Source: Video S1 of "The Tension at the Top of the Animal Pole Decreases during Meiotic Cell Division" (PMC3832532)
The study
The authors film living oocytes of the starfish Asterina pectinifera during meiosis, a highly asymmetric division that yields a large egg cell and tiny polar bodies. They fit the cell outline to a mathematical model to estimate tension at the surface, and compare it with the actin distribution.

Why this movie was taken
It shows the shape of one whole oocyte, the raw material for the tension estimates. Follicle cells were removed, meiosis was restarted with 1 µM 1-methyladenine (20 min, 20°C), and oocytes were inseminated 30 min after its addition to elevate the fertilization envelope. Single panel, transmitted light, no fluorescent marker; animal pole at the top. The printed clock is upside down and appears to run from 17:00:46 to 17:08:35, about 7.8 min over 40 frames (about 12 s apart if evenly spaced). No scale bar; low-resolution images in the paper are 0.51 µm per pixel, but this is not stated for this file.

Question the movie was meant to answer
Does the outline of the oocyte change during meiotic division, and if so where and when?

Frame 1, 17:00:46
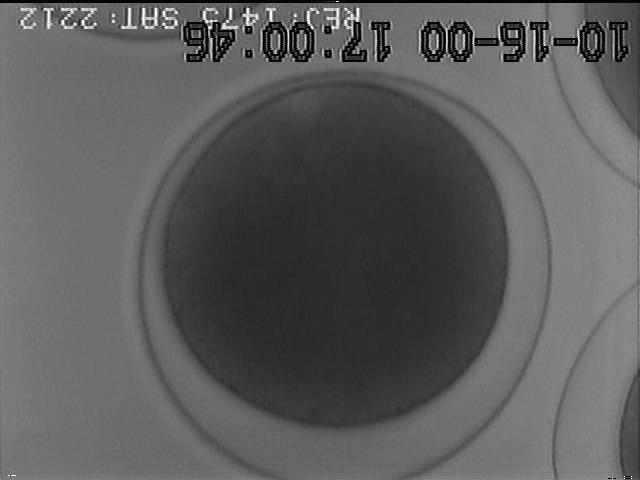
This is a starfish oocyte resuming meiosis, a large, yolk-packed cell that must discard half its chromosomes while losing almost no cytoplasm. 1-Methyladenine triggers Cdk1-cyclin B activation, the nucleus (germinal vesicle) breaks down, and a small spindle anchors end-on at the animal-pole cortex. In animal oocytes generally, Cdk1 inactivation and spindle signals then let Rho organise an actomyosin ring around the spindle's outer pole, and the surface inside it bulges out as a polar body. Beneath the membrane, cortical actin and myosin generate tension that resists internal pressure. Equal tension everywhere favours a sphere, so departures from roundness can reveal where tension changes, which is what the outline is meant to test.

Here the oocyte is still nearly circular, with no bulge or furrow, so tension is probably close to uniform. The yolk makes the cytoplasm opaque, except for a small paler patch under the animal surface, probably where the spindle and its surroundings exclude yolk. That would fit a stage before first polar body emission, though chromosomes are not visible. The fertilization envelope has lifted after cortical granule release, leaving a perivitelline space that is narrow at the animal side and wide at the vegetal side, so most of the surface is free to change shape.

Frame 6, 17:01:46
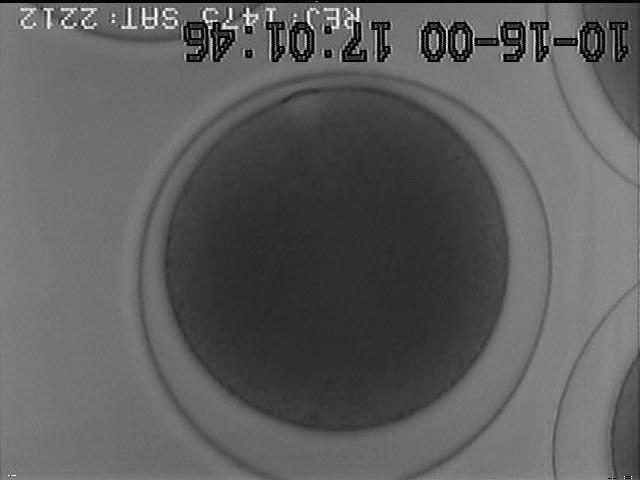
The oocyte is starting to deform at the animal pole, probably the first step of polar body emission. Over the pale patch the outline loses its smooth curve: a faint angle shows by about 17:01:16 and sharpens over the next half minute into a low, flat-topped shoulder with a notch on one side. The notch could be one edge of the actomyosin ring drawing inward while the membrane over the spindle pole yields outward. A weaker cortex inside the ring, a stronger one around it, or both would give this shape, and the outline alone cannot separate them. That the shoulder forms at the patch supports the idea that the spindle lies there.

The rest of the surface stays close to circular, so any change in tension that alters shape is still mostly local. The oocyte has also settled slightly away from the envelope on its animal side, which may be simple drift within the perivitelline space.

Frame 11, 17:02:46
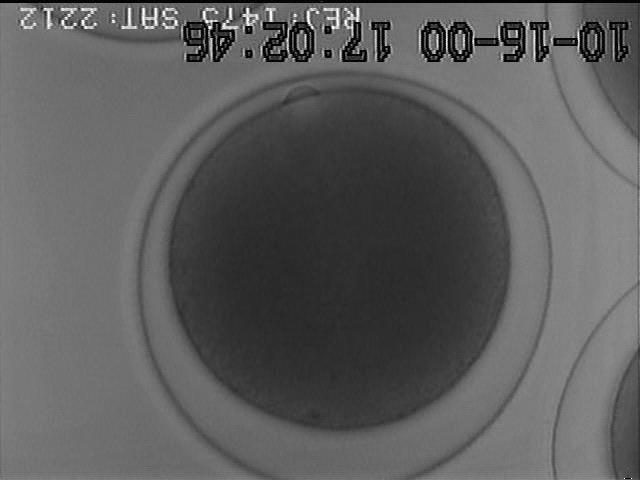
The oocyte is now pushing out its polar body, almost certainly the first. The flat shoulder gains a second defined edge by about 17:02:06, then swells steadily over the next 40 s into a rounded, translucent dome about a tenth of the oocyte's diameter across. Its clarity shows that it holds almost no yolk, so it probably takes up the yolk-poor cytoplasm around the outer spindle pole, together with one chromosome set, though neither spindle nor chromosomes can be seen.

The dome grows taller while its base stays about equally wide, so bulging is so far outpacing constriction. Its shape does not say what pushes it. Resting internal pressure could inflate a weak polar cortex inside the presumed actomyosin ring, or actin assembling under the membrane could drive it outward. In other starfish oocytes, blocking or boosting myosin contraction leaves the size of this protrusion unchanged (PMC5636809), and the extra pressure made by the surface contraction wave is far too small to push it out, so local actin assembly was proposed instead (PMC6264906). A squeeze by the rest of the cell is therefore an unlikely cause.

The dark line across the base may be the yolk boundary or the furrow's edge, and does not prove separation. Elsewhere the oocyte stays nearly round; its equator and vegetal cap narrow by only about 1%, a hint of early tightening close to the limit of what the outline can show.

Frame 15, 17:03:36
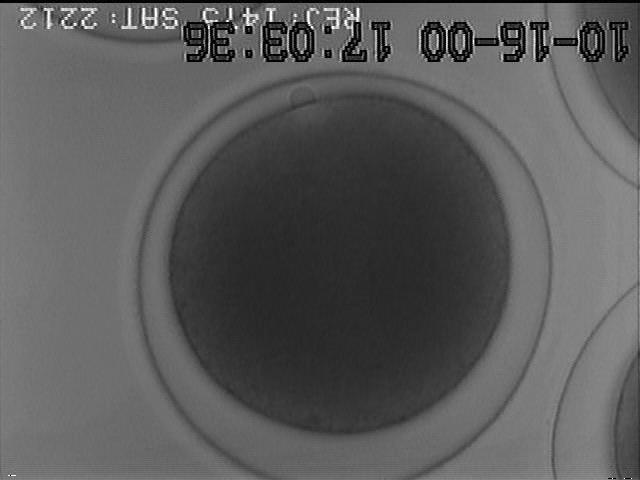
The actomyosin ring is now probably narrowing the neck of the polar body, so constriction has overtaken bulging. Over about 50 s the base of the broad dome draws in from about 10% to about 6% of the oocyte's diameter, while its top rounds up into most of a sphere about 7% across. The body still sits on a base nearly as wide as itself, so closure is under way rather than complete. By rough geometry its volume is much the same as the dome's, so the ring seems mainly to be gathering cytoplasm already extruded. In other starfish oocytes this pinching, unlike the protrusion, fails when Rho or myosin is blocked (PMC5636809). The round top suggests a fairly even surface tension over the polar body. Whether a cytoplasmic bridge remains cannot be resolved, and abscission often lags ring closure in other dividing cells.

The pale patch persists in the oocyte beneath the polar body, consistent with the inner spindle half and its chromosomes staying behind for meiosis II.

The animal surface looks slightly flatter beside the neck and farther from the envelope, while the vegetal edge shifts less. This hints that tension is changing beyond the ring, though drift could explain part of it.

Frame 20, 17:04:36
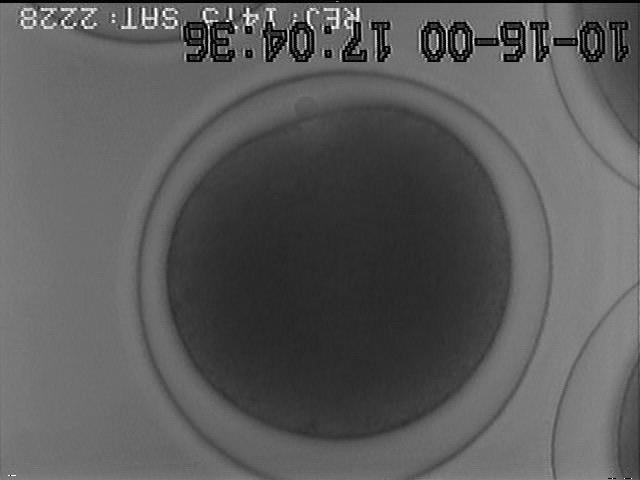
The oocyte is now deforming on a much larger scale than the polar body. Over this minute its animal side flattens progressively, most clearly along one flank of the polar body, where the curve becomes almost straight and the surface turns more sharply at a rounded shoulder beyond. The animal-vegetal height falls by roughly 2% while the width grows by about 1%, as expected for a cell flattening at constant volume. This strengthens the earlier hint of a tension change beyond the ring, because drift alone cannot alter curvature, although the vegetal edge's shift shows that some drift is present too.

With uniform internal pressure, a flatter surface implies locally higher tension, so the animal cortex has probably stiffened or contracted. In starfish oocytes, a Rho-driven contraction wave is known to run from vegetal to animal pole as Cdk1 activity falls. Its arrival here is plausible, but no travelling band is visible.

The polar body stays round, similar in size and close to the surface, moving inward with it. Its weakening outline may be defocus, so abscission remains unresolved.

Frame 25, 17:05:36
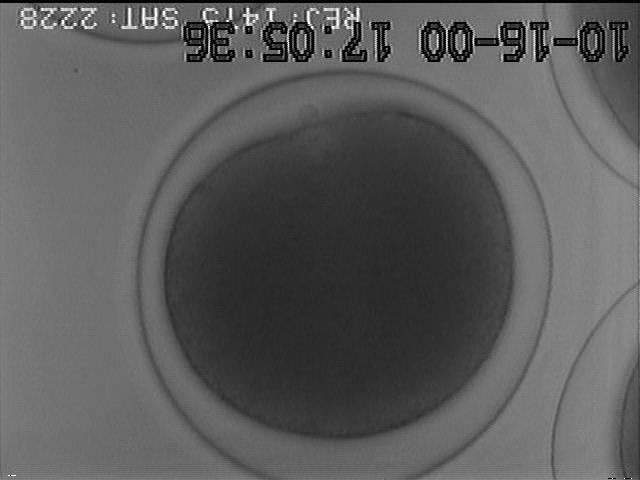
The oocyte is still flattening along its animal-vegetal axis, so tension remains uneven well after the polar body formed. The axis shortens by about another 2% while the width grows by about 1%. The animal edge recedes and the vegetal edge begins to edge toward it, which drift cannot explain and which fits squeezing at roughly constant volume.

The animal side changes most. The flank beside the polar body goes from nearly straight to faintly hollow by about 17:05:06, and stays flat or slightly hollow, while the surface beyond the polar body turns at a rounded corner. The animal edge also doubles into a line inside a blurred rim, so part of the surface outside the focal plane probably stands higher than this section. High cortical tension flattens a pressurised surface. A dip in one section could be a saddle, as described in the starfish contraction wave (PMC6264906), or could need cortical stiffness or a pull at the old neck. The late contraction wave remains a good candidate, though actomyosin is unlabelled.

The polar body moves inward with the receding surface instead of staying by the envelope, so it is probably still tethered or adherent. Its outline also narrows by about a fifth, from about 7% to under 6% of the oocyte's diameter. Blur, tilt or real loss of volume could each explain that. The pale patch persists beneath it.

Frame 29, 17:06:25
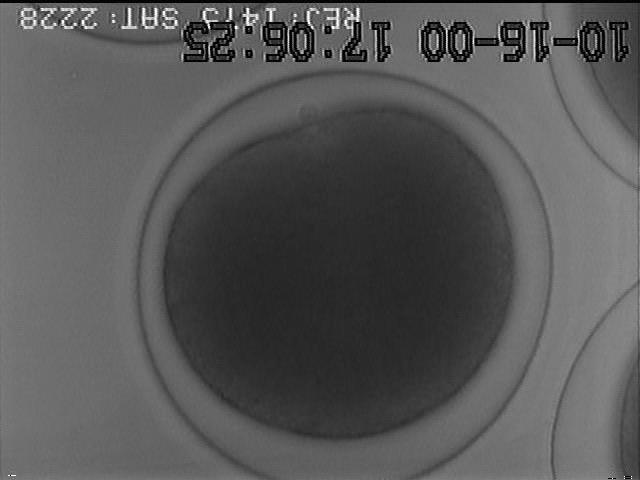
The oocyte reaches its greatest flattening and is only then beginning to relax, so the uneven tension looks transient. The sides keep spreading until about 17:06:05, widening the equator by a further 1% or slightly less, while the axis through the polar body is shortest at about 17:05:45–17:06:05. At that moment the oocyte is nearly a tenth broader than it is long. By 17:06:25 the width has started to fall and the animal surface has moved outward slightly, lengthening the axis by about 1%, while the vegetal edge stays almost still. The reversal is small, but length and width changing in opposite senses cannot come from drift.

The animal outline also changes character. The flank beside the polar body regains some outward curve away from the neck, and by about 17:06:15 the hollow has become a shallower, narrower dip close to the polar body. The corner on the other side is still sharp. If cortical contraction flattened this side, its actomyosin is probably starting to relax, letting internal pressure round the surface again. That would fit a passing contraction wave, though decay of tension in place would look much the same.

The dip may persist because the cortex at the old ring stays stiffer or attached to the polar body, which keeps its place against the oocyte and its reduced size. The pale patch remains beneath it.

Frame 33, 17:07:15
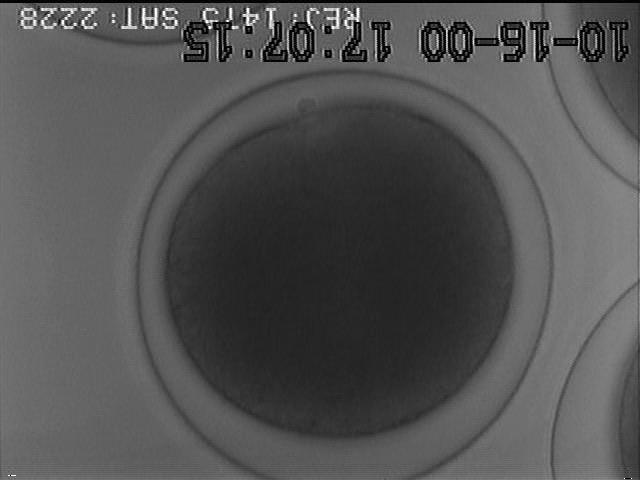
The oocyte is rounding up again, so the tension that flattened its animal side is probably fading. The flank beside the polar body bulges outward steadily and is clearly convex along most of its length by 17:07:15. The dip narrows to a distinct step at the old neck at about 17:06:45, then shallows. The width falls by about 1% while the axis through the polar body lengthens by about 2%, nearly all of it from the animal surface moving out, leaving the outline closer to a circle but still clearly broad. As cortical contraction eases, internal pressure can push the flattened region out again, while nearly constant volume draws the sides in. A contraction wave that has passed and local relaxation remain equally possible.

The polar body rides outward with the recovering surface, having earlier moved inward with it, which strengthens the case that it is tethered or adherent. Its outline sharpens but stays about a quarter narrower than at 17:04:36, so blur alone probably does not explain the earlier narrowing. Loss of volume, partial return of cytoplasm through an open bridge, or a changed viewing angle remain possible. The residual step suggests that the old ring site recovers last, perhaps because its cortex remains stiffer. The pale patch is little changed.

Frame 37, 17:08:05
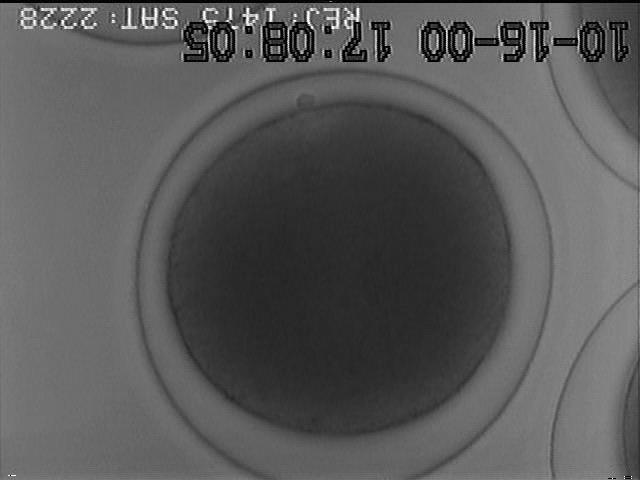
The oocyte has nearly regained its smooth, rounded outline, so surface tension is probably close to uniform again. The last irregularity, the step at the old neck, shallows gradually and is hard to find by about 17:07:45. By 17:08:05 the animal surface runs as one continuous convex arc beneath the polar body. The width falls by about another 1% while the animal-vegetal height hardly changes. The sides draw in as the flattened flank fills out, as expected if cortical contraction has eased and internal pressure is restoring the curve. The oocyte remains a few percent broader than tall, so recovery may be incomplete.

Because the neck site recovers too, any extra stiffness or pull there was probably temporary, perhaps ending as ring actomyosin disassembled. The polar body moves outward with the surface and now perches on it as a distinct sphere with no visible neck. Contact persists, but neither a thin bridge nor completed abscission can be established. The pale patch is still faintly present below it.

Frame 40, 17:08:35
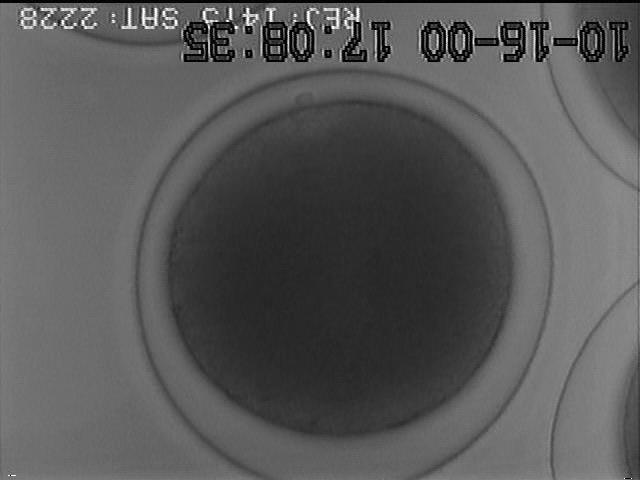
The oocyte is completing its recovery, with surface tension probably nearly uniform again. The animal surface rises slightly toward the envelope while the vegetal edge holds or moves slightly outward, so the animal-vegetal axis lengthens by about 1% at most. The width hardly changes. No dip remains at the old neck, and the oocyte is still about 3% broader than tall, so some uneven tension or slow cortical relaxation may persist.

The polar body stays on the surface as it rises. Its rim fades although the nearby oocyte edge stays crisp, so the whole view has not simply gone soft; the polar body may have tilted or moved a little out of the focal plane. Its width and height hold steady, which argues against reabsorption over this half minute. It remains about a quarter narrower than when the animal side was first flattening, for reasons the movie cannot settle, and abscission stays unresolved. The pale patch beneath it fits a spindle remnant retained for meiosis II.

Overall, the outline changed twice: locally as the polar body formed, then across the animal side in a transient flattening. That sequence fits ring constriction followed by a broader cortical contraction, but shape alone cannot identify the actomyosin behind either.

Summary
The starfish oocyte expels one chromosome set in a tiny polar body while keeping nearly all its yolk. Internal pressure works against tension from cortical actomyosin, so local tension differences appear as departures from roundness. At 17:00:46 the oocyte was nearly circular, with a pale, yolk-poor patch under the animal surface, probably the spindle region. A shoulder formed there by 17:01:46 and swelled into a dome by 17:02:46. By 17:03:36 the dome's base had narrowed, presumably by ring constriction, leaving a rounded polar body, almost certainly the first. The animal side then flattened, becoming slightly hollow near the polar body from about 17:05:06. At the peak, about 17:05:45–17:06:05, the axis through the polar body was roughly 5–7% shorter than at the start and the oocyte nearly a tenth broader than long. It then rounded up, and by 17:08:35 it was smooth but still about 3% broad. A Rho-driven contraction wave is a likely cause: in other starfish oocytes a band of flattening runs from vegetal to animal pole and arrives as the polar body forms (PMC5636809). Here the match is partial, because those waves deform the equator most, whereas this oocyte shows only about 1% narrowing elsewhere beforehand and flattens mainly at the animal pole. Actomyosin is unlabelled, and completed abscission is not shown.

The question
The outline clearly changes, in two phases. The first is local: from about 17:01:16 to 17:03:36 a shoulder, dome and rounded polar body form at the animal pole while the rest stays nearly round (compare 17:00:46 with 17:02:46). The second is broad: from about 17:03:36 the animal side flattens, peaking near 17:05:45–17:06:05, and recovers through 17:07:15 to 17:08:35. The vegetal half stays smoothly curved and broadens slightly as the axis shortens. The movie therefore answers whether, where and when for this oocyte and this division. It does not establish absolute tension, its actomyosin source, what pushes the polar body out, or the pattern in meiosis II, and it shows only one oocyte in one optical section.

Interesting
1. The flattened face at 17:05:36 lies on both sides of the polar body, roughly perpendicular to the tilted animal-vegetal axis. Broad contraction may therefore centre on the division site after the neck narrows. Moderately sure; test by imaging active Rho and myosin in three dimensions, with Rho or ROCK inhibited after ring closure.

2. The polar body follows the surface inward and then outward, suggesting a bridge or adhesion, and between 17:04:36 and 17:05:36 it becomes about a fifth to a quarter narrower and does not regain its width. Starfish polar bodies can be reabsorbed when pinching fails (PMC5636809), so some return of cytoplasm is conceivable, but tilt or focus could contribute. Fairly sure of the coupling, unsure of its nature or of true shrinkage. A membrane label in three dimensions and a photoactivated cytoplasmic dye would show whether cytoplasm is still shared.

3. The dip beside the polar body is inward in this section. Equal tension in all directions could allow it only if the surface curves outward strongly enough the other way, as a saddle; a true pit would need stiffness, directional tension or a pull, perhaps from ring remnants. Moderately sure of the dip, unsure of the cause; test with three-dimensional surface imaging, then laser-cutting the old neck or cortex and watching recoil.

